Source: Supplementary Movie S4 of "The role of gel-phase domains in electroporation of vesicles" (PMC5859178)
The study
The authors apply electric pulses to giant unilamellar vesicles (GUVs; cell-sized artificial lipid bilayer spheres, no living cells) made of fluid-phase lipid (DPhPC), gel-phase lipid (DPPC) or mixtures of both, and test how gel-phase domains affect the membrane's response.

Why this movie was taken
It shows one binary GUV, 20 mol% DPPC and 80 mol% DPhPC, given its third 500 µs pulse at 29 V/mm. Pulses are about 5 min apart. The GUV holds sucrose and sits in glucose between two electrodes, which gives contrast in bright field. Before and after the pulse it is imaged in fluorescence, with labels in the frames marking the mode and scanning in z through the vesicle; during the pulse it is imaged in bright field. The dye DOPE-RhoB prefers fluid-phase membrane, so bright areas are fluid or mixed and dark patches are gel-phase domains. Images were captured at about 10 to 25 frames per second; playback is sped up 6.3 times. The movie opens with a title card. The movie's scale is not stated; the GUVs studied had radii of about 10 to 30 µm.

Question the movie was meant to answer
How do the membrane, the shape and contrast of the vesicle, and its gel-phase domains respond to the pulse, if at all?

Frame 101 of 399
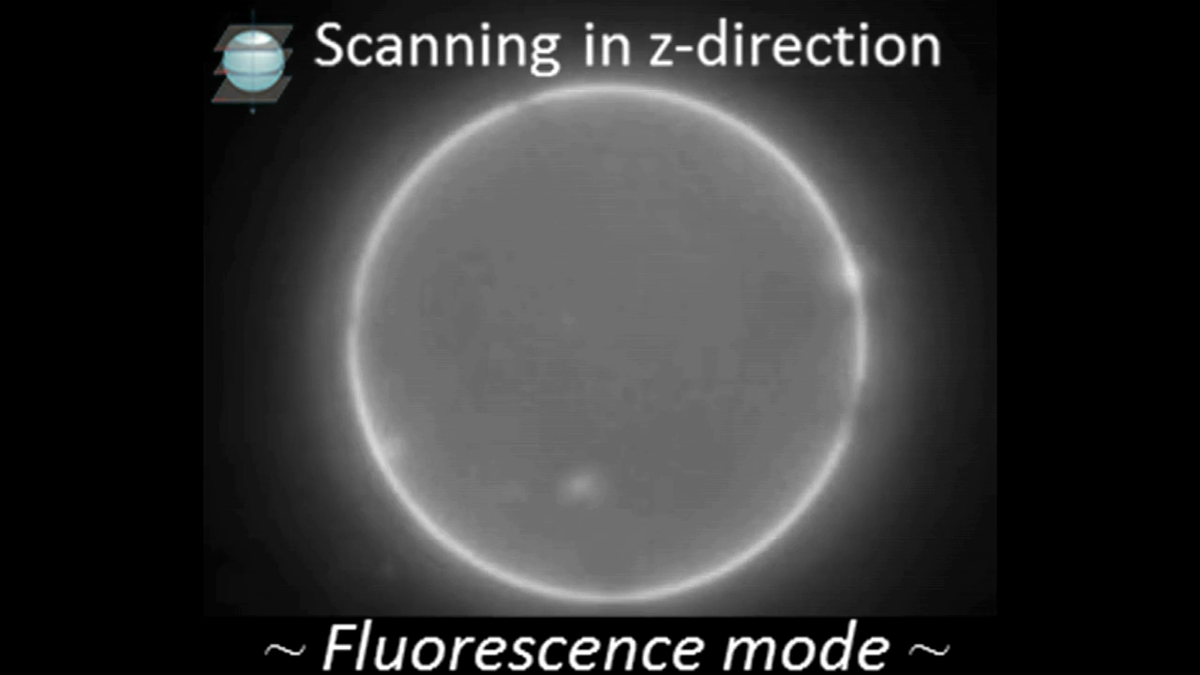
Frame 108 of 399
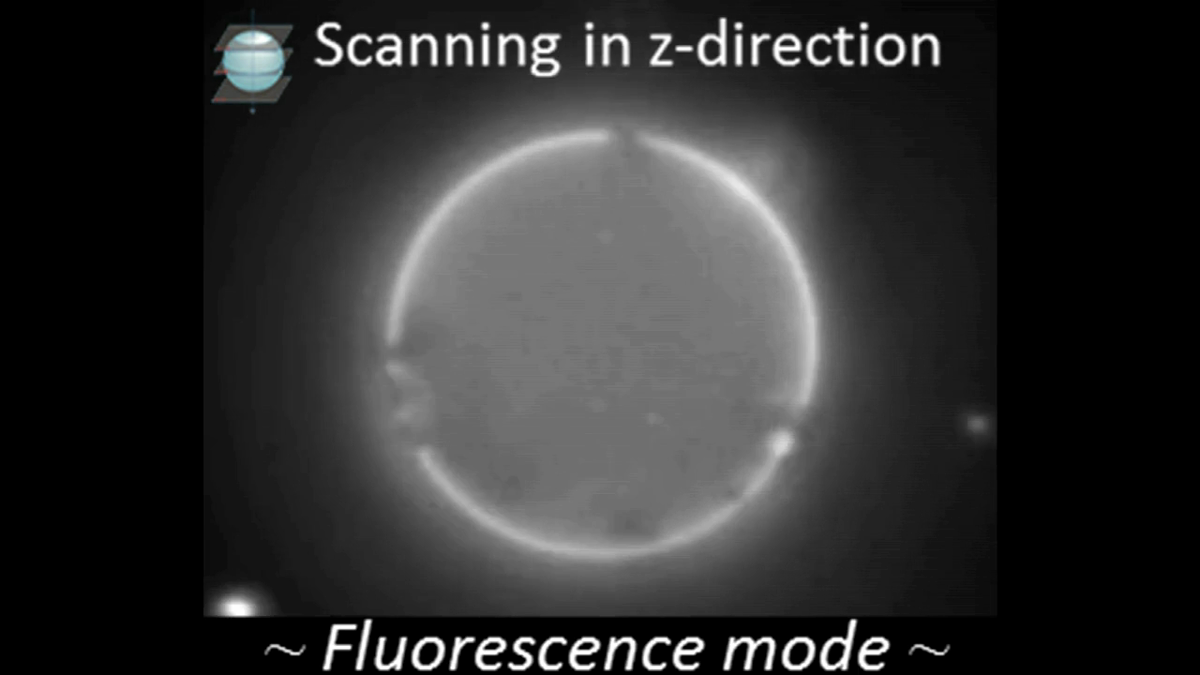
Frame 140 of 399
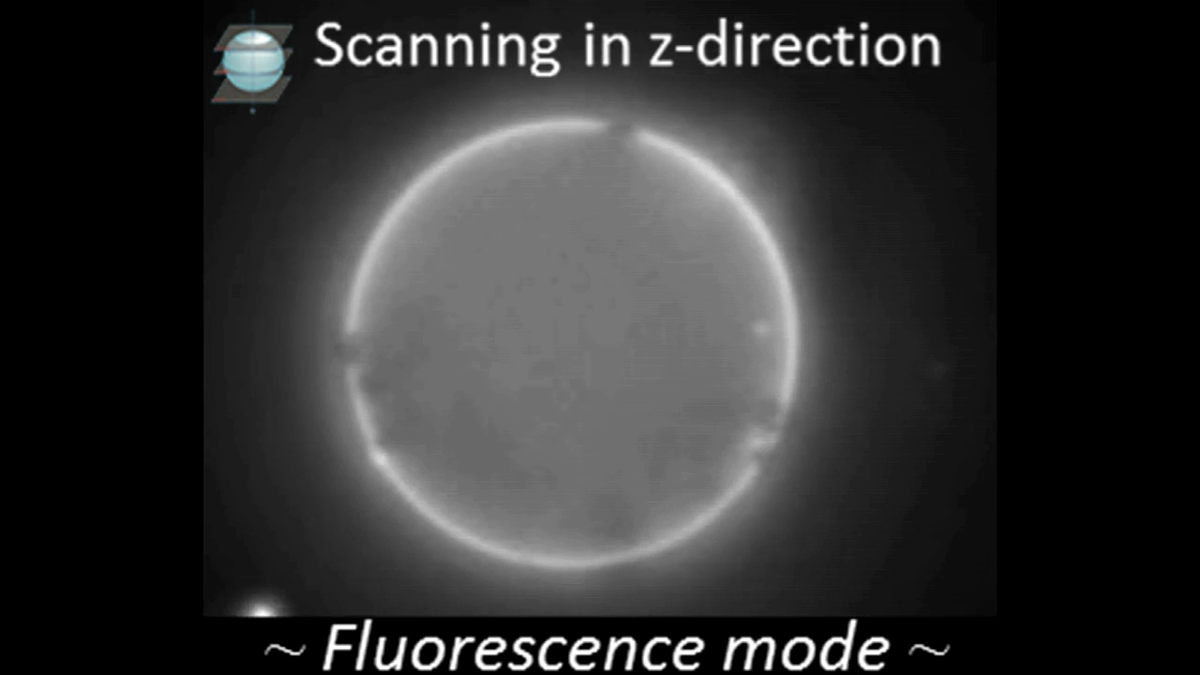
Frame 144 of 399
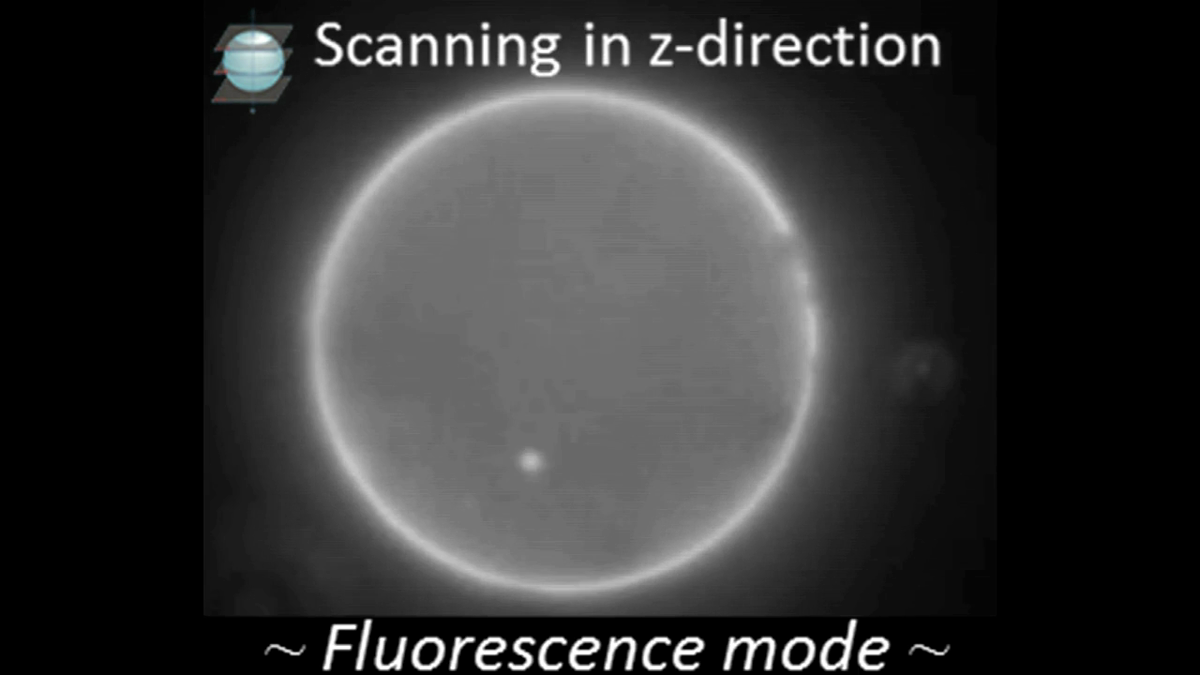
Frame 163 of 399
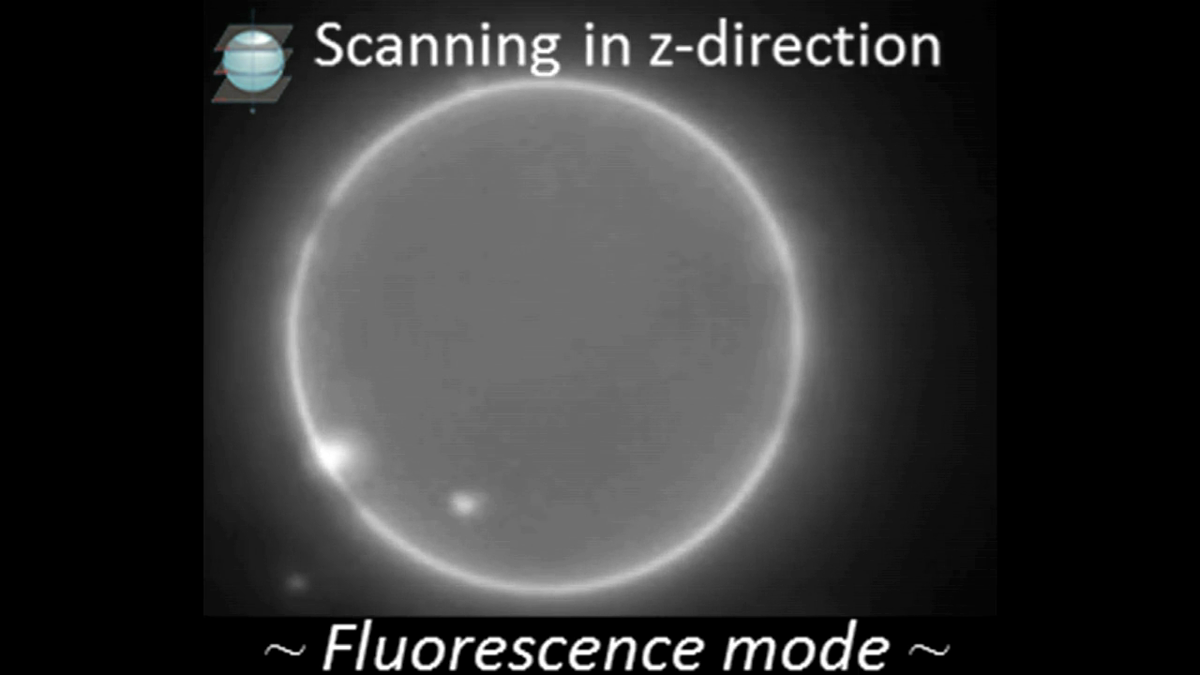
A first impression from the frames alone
The pore opens on an arc that already carried gel gaps and an attached body. The notes leave the pore's off-pole position unexplained. Three earlier features lie on roughly the same equatorial arc. A bright DOPE-RhoB body sits on the rim there (frame 101). Short gel gaps break that flank in slices near the equator (frames 103, 144, 148). In bright field a faint dark smudge appears just inside the rim there before the pulse (frames 164-205), beside the open pore (207-246), and still after healing (247-262). By theory the induced voltage varies with the cosine of the angle from the pole, so 10° off costs under 2% of it. A weak gel-fluid boundary or lipid attachment could therefore easily decide where the pore nucleates. This would be direct, though single-case, evidence that domain structure picks the pore site. Between frames 163 and 206 the vesicle could have rotated, and the smudge may be a defocused body at another height.

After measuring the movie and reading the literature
Pore overlaps gel gaps, as chance might
When an electric pulse opened a wide hole in one artificial membrane bubble, the hole covered an arc that had shown small solid patches and a bright attached blob a little earlier, but with one hole this large, near the electrode-facing side, the overlap does not show that the patches chose the site.

The claim, that domain structure picked the pore site, rests on one pore in one binary vesicle. The needed tests, pore angle against gel boundary in many vesicles and fluorescence during the pulse, cannot be run on these movies. The features are largely real; the inference is not supported.

The pore is one image, frame 207, held for the pause. Compared with the pre-pulse rim it spans about -10° to +27°, centred near +8°, and includes the pole itself. In fluorescence, gel gaps at about +7 to +16° and -10°, and a bright body at +16 to +19°, lie on or beside this arc. The overlap depends on the slice: a gap centre lies inside the arc in 7, 4 or 3 of 10 slices as the threshold rises, and in neither of the last two slices sampled before the cut. The bright-field smudge keeps its angle to within a few degrees while the vesicle drifts, so it travels with the vesicle, but it lies well inside the rim and is not shown to be the bright body.

The overlap discriminates poorly. In the frame-148 slice a random window as wide as the pore meets a gap 44% of the time, and always when centred near the cathode pole. Across other slices and thresholds these values range over 10-52% and 0-100%, so the figure is not a firm probability. The opposite pole also had a gap but no visible hole. In Movie S5, with no gaps visible in the rim, two openings are centred about 5-6° off axis; an offset of 8° needs no resolved gap. That comparison is weak: one vesicle, different lipid ratio, 890 V/mm. S6 and S1 offer no usable pore.

Against my reading, the estimated peak voltage is only about 0.8 V, using a radius from Fig. 5E, so local weak spots could matter. Rotation seems small while imaged, but the mode cut is not firmly bridged. The nucleation point is never seen.

The source paper reports pores in 7 of 13 such vesicles, on both sides, visible for about one frame, and argues that they form in fluid regions. Figs 1, 4, 5 and 6 show no map of pore angle against domains, nor does the supplement text. Searches found no direct test. What is left is a single overlap, probably incidental. Minor: frame 206, before the pause, resembles a mostly resealed pore, perhaps an editing reorder.

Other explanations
1. Gel-fluid boundary or attached lipid set the site (about 8%). For: gaps at +7 to +16° and a body at +17° within the arc; near-threshold voltage estimate. Against: overlap has little discriminating power; gap at the opposite pole without a visible hole; only a grown hole, about 11 µm (inference from scale), is seen.
2. The body or weak spot is a leftover of pulses 1-2 (about 4%). For: this is the third pulse. Against: other bodies at -150, -115 and +98°. Earlier pulses not shown; untestable.
3. Other or unknown, about 3%.
Confounder, not exclusive: the vesicle turned across the cut 163/164 (about 15%). For: the brightest body (-150°) and the bright-field smudge at +67° have no clear counterparts in the other mode. Against: bodies shift by only about 5° over the scan; the centre jumps about 9 px; a -4 to -8° shift weakly matches two features.
On the smudge only: a separate out-of-plane object about 75%. For: defocused, 25-55 px inside the rim, unmoved by the hole. Against: bright-field focus and registration unknown; its angle is only about 4° from the bright body.

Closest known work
PMC5859178 (opened; nearest): the same movie, pores on both sides, argument that pores form in fluid domains. Left over: only the angular overlap in one vesicle, which does not test the cause.
PMC8188222 (opened, passages): pulsed GUVs open one or more macropores seen as breaks in the halo, lasting about 50 ms; same pore signature, but about charge, not gel domains.
PMC6544639 (opened, passages): macropores in empty GUVs, none in actin-shelled ones; same method, no gel domains; mentions vesicle rotation as a confounder.
PMC4197780 (abstract only): phase-separating GUVs with transient osmotic pores; no electric pulse.
Sengel and Wallace (droplet bilayers) known only through the source paper's citation; not found by search.

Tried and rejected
- My first null (44% anywhere, 100% near the cathode pole) used one slice; repeated over 10 slices and 3 thresholds it varies widely, so no single figure is claimed.
- Matching features across the mode cut: two weak matches, inconclusive.
- Frame 206 as a blend of 205 and 207: poor (residual 8.1 against 4.6 for 207+247).
- Post-pulse gaps (about -125, -68, -23, +150°) to ask whether the +10° gap survived: a cut of about 1 min and unknown rotation forbid it.
- Bright-field rim as a gel detector: one sharp notch near -112° only.
- Automatic smudge position in 207: failed.
- S6 and S1 as further pore cases: none usable.
- Searches for pore site against domain boundary: no direct test found.

